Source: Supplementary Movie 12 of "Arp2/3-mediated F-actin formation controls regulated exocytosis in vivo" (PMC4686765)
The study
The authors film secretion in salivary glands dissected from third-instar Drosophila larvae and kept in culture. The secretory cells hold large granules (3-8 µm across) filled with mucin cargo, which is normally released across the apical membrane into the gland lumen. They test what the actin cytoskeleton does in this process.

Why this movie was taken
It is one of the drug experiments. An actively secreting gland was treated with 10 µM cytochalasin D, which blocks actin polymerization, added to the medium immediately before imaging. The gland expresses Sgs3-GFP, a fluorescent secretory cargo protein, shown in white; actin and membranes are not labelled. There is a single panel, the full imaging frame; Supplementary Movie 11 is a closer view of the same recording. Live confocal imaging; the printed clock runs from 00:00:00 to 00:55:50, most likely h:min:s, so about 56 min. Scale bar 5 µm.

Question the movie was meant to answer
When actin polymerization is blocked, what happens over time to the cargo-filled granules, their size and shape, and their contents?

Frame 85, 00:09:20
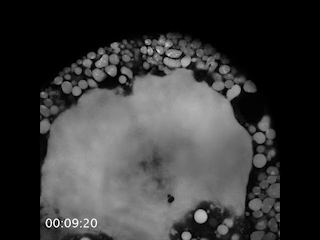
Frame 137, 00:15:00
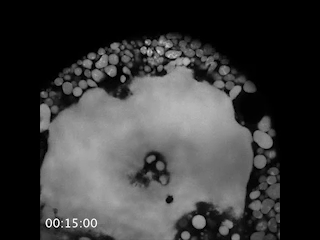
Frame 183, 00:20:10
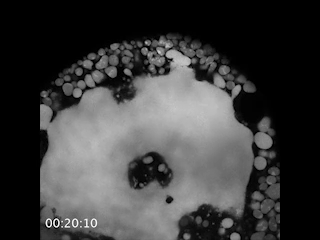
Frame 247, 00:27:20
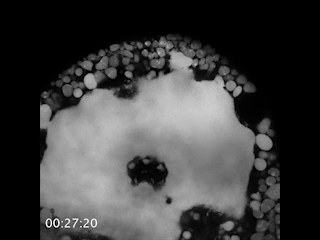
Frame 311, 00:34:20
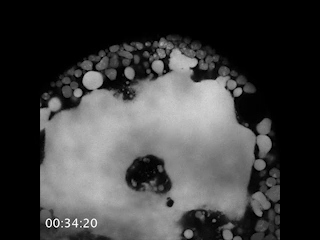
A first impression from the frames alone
A granule flashes, then drops below the luminal signal: possible transient pore and resealing. Seen: the granule nearly doubles its Sgs3-GFP near 21:20, and by 22:30 it is well below the luminal level. Inference: a compartment that stays openly joined to the lumen should settle near the luminal signal, because both cargo and pH equilibrate. Falling below it suggests the pore closed and the granule re-acidified, that fluid swelling diluted the cargo behind a narrow pore, or that the granule became thinner than the optical section. The first option would mean closure can occur without new actin polymerization, which the stalled-open picture in the notes does not include.

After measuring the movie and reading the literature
Flashing granule dims after fusing; no resealing shown
With actin blocked, one small cargo granule brightens suddenly as it fuses, swells briefly while dimming to below the signal of the lumen, and then shrinks at the lumen's edge without ever flashing again, so the movie gives no positive sign that its fusion pore closed.

The first reader saw a small granule flash and then fall below the luminal signal, and suggested its fusion pore opened and resealed although actin polymerization was blocked.

The flash and fall are real. The core is 123-124, jumps to 207 at 21:20 (1.25 times lumen), and is about 135 some 80 s later, 0.82 of lumen. Lumen and an unfused neighbour are nearly steady, so gain and bleaching do not explain it. A second small granule beside it behaves alike.

The tests that resealing needs, a luminal dye, a pH-insensitive tag and a z-stack, cannot be run on this movie. One indirect sign can be looked for: a second fusion flash, the mark used for kiss-and-run in this gland. It is absent; over the next seven minutes the largest single-frame rise is about 5 units. The granule instead sinks to the lumen edge and shrinks. A dark band that later separates it from the lumen in this plane means closure is not excluded.

What the first reader did not note is that the granule swells as it dims. Its width grows from 7.0 to about 9 pixels within five frames, about twice the volume if it is a sphere. Dilution would therefore be enough for the early fall. But this is one granule, and it does not generalise: among nine flashing granules measured, two dim by 10-12% without growing and two grow without dimming. After frame 198 this granule dims slightly while narrowing, which swelling cannot explain. I therefore hold dilution at only about 0.5.

The premise that an open granule must match the lumen is weak here. Eight of 11 flashing granules, or six of nine without the two small ones, sit at or below 0.88 of a common luminal reference 20 frames later, and the lumen varies from about 126 to 192 at one time. In Latrunculin A the median is 0.94 at the +30 point and 8 of 36 are below 0.85, so a deep fall is the minority. One untreated granule checked by eye also flashes and dims, so the pattern is not specific to the drug.

The source paper already uses the flash as its mark of fusion and plots post-fusion swelling; untreated examples are in Fig. 1c,d. PMC10501449, opened, already reports full collapse and kiss-and-run in this gland, including without actomyosin recruitment. Only the cytochalasin D setting would be new, and it is not demonstrated.

My reading: ordinary fusion with brief swelling, cause of the sub-luminal level unsettled; resealing about 0.12.

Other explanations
1. Pore closes and granule re-acidifies (~0.12). For: the core returns near its pre-fusion value; after f198 it dims a little while narrowing; a darker band (72-78) lies between G1 (~125) and lumen (~147) in f212-218. Against: most of the fall accompanies swelling; no second flash in ~7 min; G1 shrinks at the lumen edge. A bright bridge to the lumen in f195-212 is weak evidence for an open pore, because a bump was there before fusion.
2. Optical: thinness, edge of section or movement (~0.2 as main cause of being below lumen; joint cause of the late fade). For: G1 and G2 are small; G1 moves several pixels; an unfused neighbour fades 118 to ~80 by f266. Against early: width grows and the neighbour is nearly steady.
3. Cargo loss or mixing through an open pore, or merging with a dim lower lobe (~0.18). Explains a fall to lumen level; does not by itself explain going below. The lower lobe brightens only 65 to 84-89. Slow collapse after f210 fits but cannot be separated from 2.
4. Bleaching, gain, codec: rejected for the step and early fall.

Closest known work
PMC10501449 (opened), nearest: same gland and cargo. Describes swelling after fusion, full collapse and kiss-and-run, including kiss-and-run without actomyosin recruitment, recognised by consecutive fusion events of one vesicle. Kiss-and-run is 23% in wild type, 50% in Arp3 knockdown, 42% with 100 uM CK666; full collapse 6%, 27%, 19%. Differs: Arp2/3 perturbation, not cytochalasin D; and its repeat-fusion hallmark is absent in G1. Left as new: at most the same behaviour under cytochalasin D, which is not demonstrated here.
PMC4686765 (source, opened): flash as fusion, swelling, hydration.
PMC9813115 (abstract only): glue granules acidify as they mature, so a pH-based flash is plausible.
PMC10038153 (abstract only): Swip-1 and actin on fused glue granules.

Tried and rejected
Watershed tracking of G1 leaked into the lumen after f198; a fixed box with a lumen cut replaced it, ignored after f266 when it picks up another granule. The fixed-threshold area in that box also rises with brightness, so width is the better size measure. Fixed-position traces run low for G1 and G2 beyond about +10. LatA radii of 16 are the search limit and are ignored. The automatic event list for untreated Movie 3 includes the printed clock and moving granules, so its count (143) is not used. Arp3 automatic events and the single Arp3 patch could not be tied to defined granules. A general swelling-dims-granules rule was tested and rejected.

